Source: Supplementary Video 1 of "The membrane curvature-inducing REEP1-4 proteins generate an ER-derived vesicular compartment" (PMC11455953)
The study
REEP1-4 are membrane proteins related to REEP5, a protein that helps shape the tubules of the endoplasmic reticulum (ER). Mutations in REEP1 and REEP2 cause Hereditary Spastic Paraplegia, but what these proteins do in cells was unclear. The authors use tagged and endogenous proteins, mutants and microscopy in cultured human cells to ask where REEP1-4 are located and what determines this.

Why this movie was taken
It is part of the basic description of REEP1 in living cells, adding time to the still images. Live U2OS cells (human) stably express wild-type REEP1 fused to mEmerald (REEP1-mEm, green) and mScarlet-Sec61β (magenta), a general marker of the ER membrane. No drug or other treatment is mentioned. It is a single merged two-colour panel, taken by confocal fluorescence microscopy, with one frame every 2 s for 2 min (61 frames). Scale bar 2 µm. The text and white arrowheads on the first frame were added by the authors.

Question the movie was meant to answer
How is the REEP1 signal distributed relative to the ER network, and how do the two behave over time?

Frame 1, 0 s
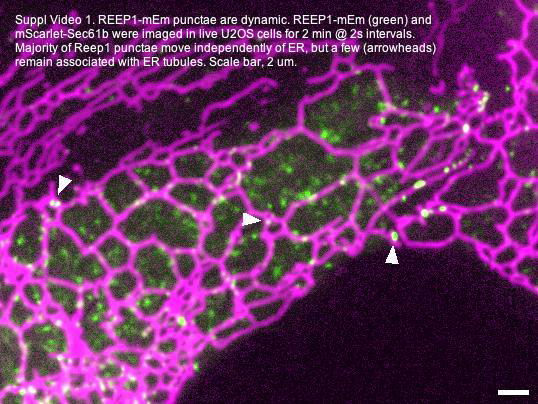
The ER of these U2OS cells is a continuous membrane network, and mScarlet-Sec61β, a tail-anchored translocon subunit, marks it throughout. In the thin periphery it forms tubules joined at three-way junctions around polygons of cytosol, and toward the lower left it becomes a denser meshwork, probably nearer the cell centre. From other work, REEP5 and reticulons stabilise the high curvature of tubules; their membrane hairpins were long pictured as wedges, but assembly into curved oligomeric scaffolds may matter more (PMC10162974). Atlastins fuse tubules at junctions, and microtubule motors continually pull and rearrange them. REEP1, as a REEP5 relative, might be expected to fill the same tubules; the movie tests whether it does and whether it moves with them.

At this moment REEP1-mEm does not trace the network. It concentrates in small puncta, many lying inside the polygons away from any resolved tubule, over a faint haze that could be cytosolic protein or fast, unresolved small carriers. Other, often brighter puncta overlap tubules or junctions, including those the authors mark as ER-associated. Overlap in one frame cannot separate attachment from chance crossing; shared movement can. The haze stops at clear borders: the neighbouring ER at upper left has about a quarter of it and few puncta, and the network at far right less than half, so both probably belong to cells expressing less REEP1. Several of the brightest puncta lie along that right-hand border. The puncta could be vesicles, other organelles or protein clusters; Sec61β is not evident in those within the polygons.

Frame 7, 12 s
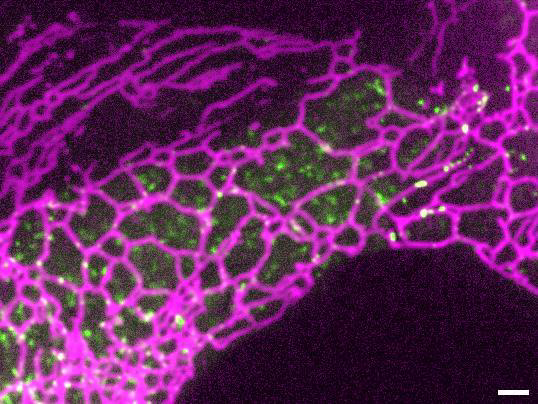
The REEP1 puncta inside the polygons reshuffle far faster than the ER around them. Within 2 s most have no clear successor nearby, while the Sec61β outlines of most polygons stay recognisable for several frames. This argues against these puncta being fixed to the resolved tubules. Small vesicles diffusing in the cytosol would behave this way, but at 2 s sampling brief motor-driven runs or focus changes cannot be excluded.

The ER remodels more slowly. Near the marked pair at the left edge of this network, a tubule spans a polygon by about 4 s, leaving a narrow compartment that persists at 12 s, probably by tubule extension or sliding followed by fusion.

A second population of REEP1 puncta barely moves. The bright, often elongated ones toward the right, including the marked one, keep their positions, and so does the fainter marked punctum in the middle, at the corner of a tiny ER ring, while tubules beside that ring come and go. The middle one is the more telling, because it lies inside the REEP1-rich network and its neighbourhood is being remodelled; it supports stable association without yet proving tethering. The left marked pair stays on its junction but is dimmer at 12 s.

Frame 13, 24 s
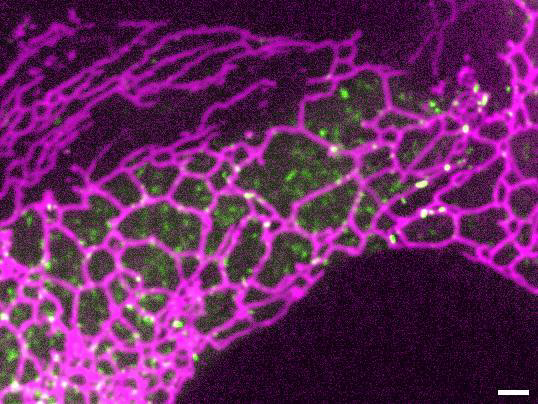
The ER network keeps remodelling locally within a stable overall plan. Near the dense meshwork, a small polygon shrinks to a diamond by about 16 s. Between 20 and 22 s the polygon below it narrows abruptly as its apex slides away from the diamond toward the denser ER, leaving its two neighbours sharing a wall. Junction sliding or tubule zippering would do this, probably driven by membrane tension or microtubule motors.

The mobile REEP1 puncta still reshuffle within 2 s even in polygons whose borders barely change, so ER movement does not explain their motion.

The bright, elongated puncta toward the right remain in place for all 24 s, as does one within the dense meshwork, where nearby tubules rearrange. That favours anchoring of this second population, though not necessarily to the ER. A row of small puncta on the right thins to one bright punctum and fainter remnants; departure, dimming or loss of focus could each explain this.

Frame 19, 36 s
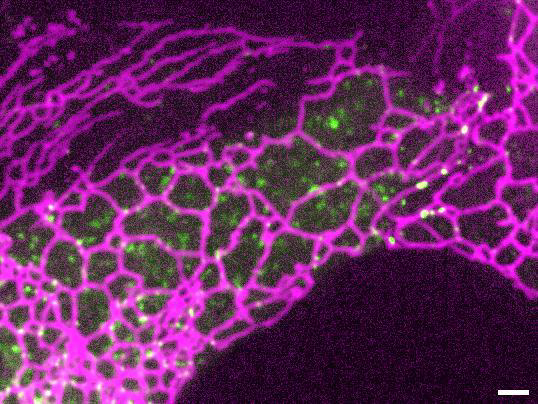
The ER keeps rewiring locally while its overall plan holds. In the middle of the network, two parallel tubules enclosing a narrow slit of cytosol have become one wavy wall by 36 s, probably by sliding or zippering together. A tubule also probes into the large upper polygon from its right-hand wall and is gone by 36 s, apparently having retracted without forming a lasting junction. By 36 s, a new tubule crosses the polygon beneath the stable bright REEP1 pair on the right.

That pair and its elongated neighbours hold position as this tubule appears, so the local remodelling does not displace them. The bright cluster in the dense meshwork, held since the start, now comes apart: it shows two lobes at 32 s, and by 36 s one bright punctum lies about 1 µm away, toward the meshwork edge, leaving a fainter remnant behind. Two carriers separating, or one dividing, would look like this; either way, a held REEP1 structure can become mobile.

REEP1 puncta within polygons still reshuffle between frames. A brief curved streak at 30 s in the upper polygon could be a tubular carrier, or one punctum moving during the scan.

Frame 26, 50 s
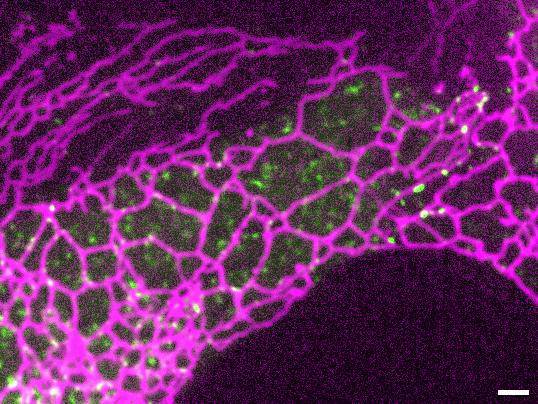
The ER both gains and loses tubules here, without losing its overall layout. At the left, a tubule extends from the junction carrying the marked REEP1 punctum by 38 s and persists to 50 s, splitting a polygon. Nearby, another grows into a broad polygon at 38-40 s and crosses it by 44 s, but is a stub at 46 s, so any contact was brief or unstable. Above it, a small triangular compartment between two polygons shrinks between 46 and 50 s as one wall slides toward the next and fades, probably by zippering. A tiny ring at a nearby junction narrows to a slit at 48-50 s, though closure is not established.

REEP1 puncta mark both settings: the right-hand group and the marked punctum at the middle ring hold position, while those within polygons keep reshuffling. An elongated REEP1 structure in the largest polygon stays nearly in place at 48 and 50 s, favouring a real elongated carrier or cluster over a scan artefact there. The bright punctum that left the meshwork cluster settles at the meshwork edge by about 40 s and stays there to 50 s, so it was mobile for only a few seconds before being held again.

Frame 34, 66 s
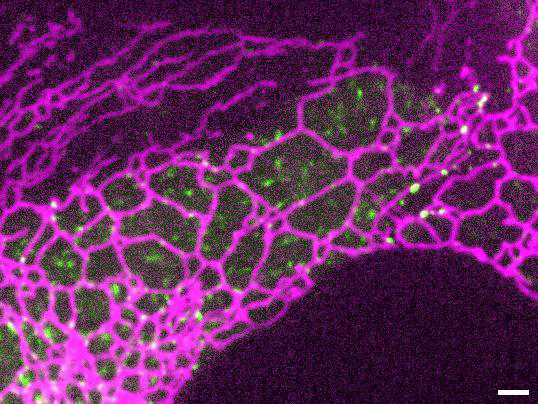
The ER adds another cross-connection while keeping its overall layout. Just right of the junction carrying the marked left-hand REEP1 punctum, a tubule about 3 µm long spans a polygon between 50 and 52 s and still divides it at 66 s, so it has probably fused at both ends. That is fast for simple tip growth, so a tubule sliding along a microtubule or zippering off a wall is also possible. By 66 s a further tubule reaches into the leftmost polygon, without a confirmed landing.

REEP1 remains at that junction throughout, as does the bright punctum at the meshwork edge, so both are held for tens of seconds in a network that is being rebuilt around them. On the right, the bright pair holds still while the elongated REEP1 structure above it shifts a few tenths of a micrometre after 60 s, apparently along its tubule. It therefore stays close to the ER but is not rigidly fixed, which fits a loosely tethered carrier or a mobile REEP1 domain.

Inside the polygons, puncta still reshuffle between frames.

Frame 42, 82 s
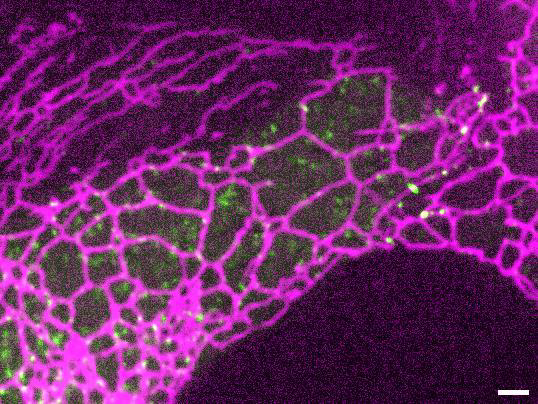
The ER converts a tubule probe into a lasting partition here: the one reaching into the leftmost polygon at 66 s spans it by 68 s, and the resulting wall persists to 82 s, consistent with fusion. In the middle, the diagonal wall of the elongated polygon shifts outward by 80 s, leaving a short stub in its neighbour, probably by junction sliding and partial detachment. A tiny ring at a left-hand junction widens at 76 s and shrinks again to near the resolution limit by 82 s. At 82 s a new tubule about 2 µm long probes the large upper polygon.

On the right, the REEP1 pair stays fixed, while the elongated REEP1 structure above it stays in place but changes tilt. This fits a tethered, separate carrier better than a domain lying along a tubule, although tubule movement could contribute. From 78 to 82 s a bright REEP1 punctum stays on the walls around the upper polygon's left corner, shifting by about 0.6 µm along them between 80 and 82 s; it may be a newly docked carrier moving on the ER. Puncta within polygons still reshuffle.

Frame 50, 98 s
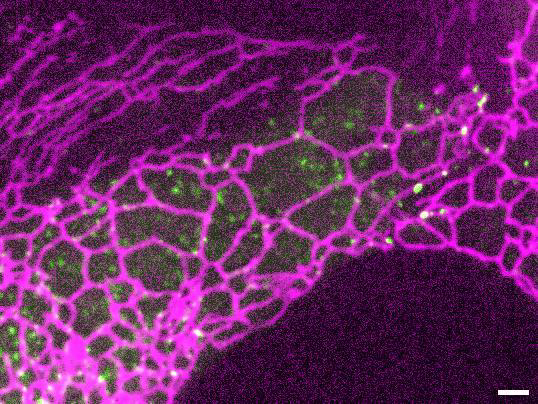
The ER keeps extending and withdrawing tubules within its overall plan. The probe into the large upper polygon reaches about 3 µm at 84-86 s, shortens to under 2 µm by 96 s and is gone at 98 s, so it never formed a lasting partition; the stub left by the shifted middle wall is also lost. In contrast, a new wall crosses a polygon in the REEP1-poor network at right by 90 s and remains at 98 s, consistent with fusion. At left, small polygons rearrange into narrow compartments between near-parallel diagonal tubules, probably through junction sliding.

REEP1 structures change state here. The punctum on the upper polygon's left wall lies just beside the wall at 86 s and apparently inside the polygon, about 0.6 µm away, at 88 s, as a carrier detaching from the ER would; a punctum sits on that wall again at 94-96 s. The left marked punctum, on its junction for some 90 s, loses about half its brightness between 90 and 94 s, so it has left, dispersed or moved out of focus. The bright punctum at the meshwork edge moves about 1 µm between 82 and 88 s, then pauses. The right-hand pair stays put, while the elongated structure beside it reverses its tilt and shifts a few tenths of a micrometre, strengthening the case for a loosely tethered carrier. Most puncta within polygons still reshuffle.

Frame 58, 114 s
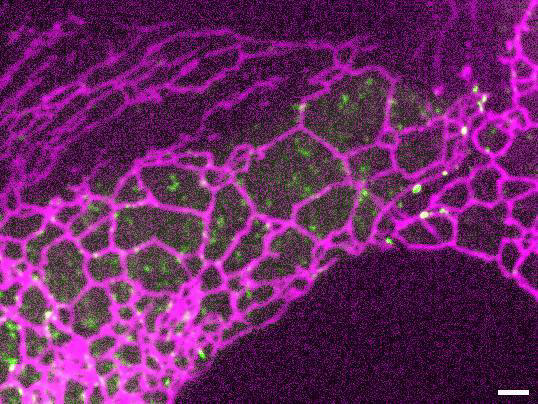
The ER continues to rearrange by moving junctions along existing tubules. In the middle of the network, a diagonal wall that met its neighbours at one junction at 98 s meets a short new upright segment by 106 s and still does at 114 s, about 1 µm away, as adjoining walls sliding or zippering together would produce. To its right, a faint tubule now closes off a narrow leaf-shaped compartment, with a REEP1 punctum at its apex at 114 s. A tubule probes about 1.6 µm into a lower polygon at 104-106 s but is only a stub by 114 s, so it found no lasting partner. The recent crossing in the REEP1-poor network persists, favouring fusion.

The right-hand REEP1 pair stays fixed, and its elongated neighbour barely shifts. At the meshwork edge, the bright punctum lingers from 100 to 108 s, then moves over 1 µm along the edge by 114 s, a further switch from held to mobile. In one left-hand polygon, REEP1 signal stays near one spot from about 104 s while changing shape, with no resolved tubule there; crowded carriers or one deforming structure could explain this. Most other puncta within polygons still reshuffle.

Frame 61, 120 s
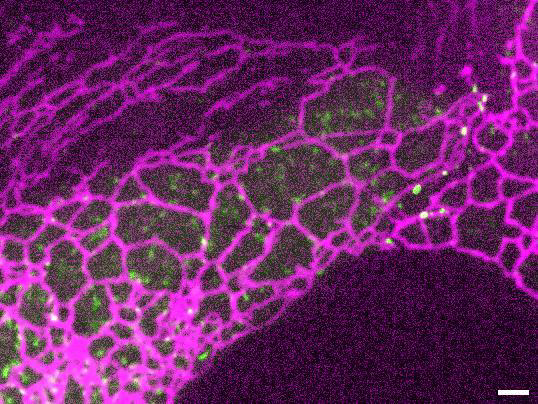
The ER sends out a fast new cross-connection. At 116 s, a tubule about 2.5 µm long reaches into the large upper polygon from the junction at its right. By 118 s it spans about 5 µm to the opposite wall, and it still cuts off a wedge-shaped compartment at 120 s. Growth above 1 µm/s suits motor-driven pulling or sliding along a microtubule; fusion is likely but barely tested. A REEP1 punctum lies at the landing site at 118 s but is not evident there at 120 s; it could have travelled with the tip or be passing. The leaf-shaped compartment seems to open as its faint wall is lost. The stub in the lower polygon extends again to over 1 µm at 118 s and is gone at 120 s.

On the right, the REEP1 pair stays fixed while the lower end of the tubule beneath it slides sideways. The signal held in the left-hand polygon breaks into several puncta at 116 s, favouring crowded carriers. Over the full 2 min, REEP1 appears mainly in mobile and held puncta, not throughout the ER; their identity needs other markers.

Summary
The ER in these U2OS cells is a connected membrane network that keeps its overall plan while individual tubules are gained, lost and slid along one another. Between 20 and 22 s a polygon narrows as its apex slides away. At 50-52 s a tubule spans a left-hand polygon and persists, consistent with fusion, and by 68 s a probe into the leftmost polygon has become a lasting wall. Other probes fail, such as the one in the large upper polygon that reaches about 3 µm at 84-86 s and is gone by 98 s. At 116-118 s a tubule crosses about 5 µm of cytosol, fast enough to suggest motor-driven pulling or sliding along a microtubule.

REEP1 appears mainly as puncta with two behaviours. Most of those inside polygons reshuffle within 2 s throughout, while a minority hold position for a minute or more. Some switch: a bright punctum leaves the meshwork cluster at 32-36 s, is held at the meshwork edge from about 40 to 82 s, moves about 1 µm by 88 s, and moves over 1 µm again between 108 and 114 s.

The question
REEP1 does not fill the ER network evenly as Sec61β does. It concentrates in puncta, many in ER-free spaces (0, 24, 66 and 98 s), over a faint haze. These reshuffle between consecutive frames even where polygon borders barely change, so most move independently of the resolved ER. A few stay at tubules: the bright right-hand group and the marked punctum in the middle for 2 min, and the left marked one for about 90 s before it fades. Association is therefore lasting for some puncta but not permanent for all. Other movies of the same study, with a different tag and ER dye, show the same mixture, so it is not peculiar to mEmerald.

The movie answers the distribution question clearly at this resolution, but the dynamics only partly. Sampling at 2 s prevents tracking of most fast puncta, and lasting proximity does not prove attachment. It does not identify the puncta, exclude faint REEP1 in tubules, or show whether endogenous REEP1 behaves alike.

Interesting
First, the elongated REEP1 structure at right shifts and tilts (66-98 s) while staying near its tubule, and the pair beside it stays fixed as a tubule's lower end slides at 116-120 s. This suggests loosely tethered carriers, perhaps held by something besides the ER. Confidence is moderate, and this group lies where the REEP1 haze fades into a weaker network, so it may not be typical. Label microtubules, actin and organelles, depolymerise each filament system, and use correlative electron microscopy.

Second, REEP1 puncta appear to dock, move and leave: the meshwork punctum alternates between held and mobile, and one on the upper polygon's wall (78-84 s) seems to step off it at 86-88 s. A punctum at the landing site of the fast tubule at 118 s is also suggestive, since companion movies are reported to show puncta travelling with growing tips and one detaching from the ER. This could mean reversible docking or microtubule-based transport. Confidence is moderate for the bright meshwork punctum, which has a clear successor in most frames, and low for the others. Image at 10-20 frames per second, with sparse photoactivation and a microtubule marker.

Third, a REEP1 haze fills polygons in the expressing network but is about fourfold weaker in the neighbouring ER at upper left. It could be unresolved small vesicles or non-membrane protein. Confidence is high that it is present, low on its nature. Fluorescence correlation spectroscopy could separate them by diffusion speed, membrane flotation by buoyancy, and a free-mEmerald control would reveal cleaved tag.

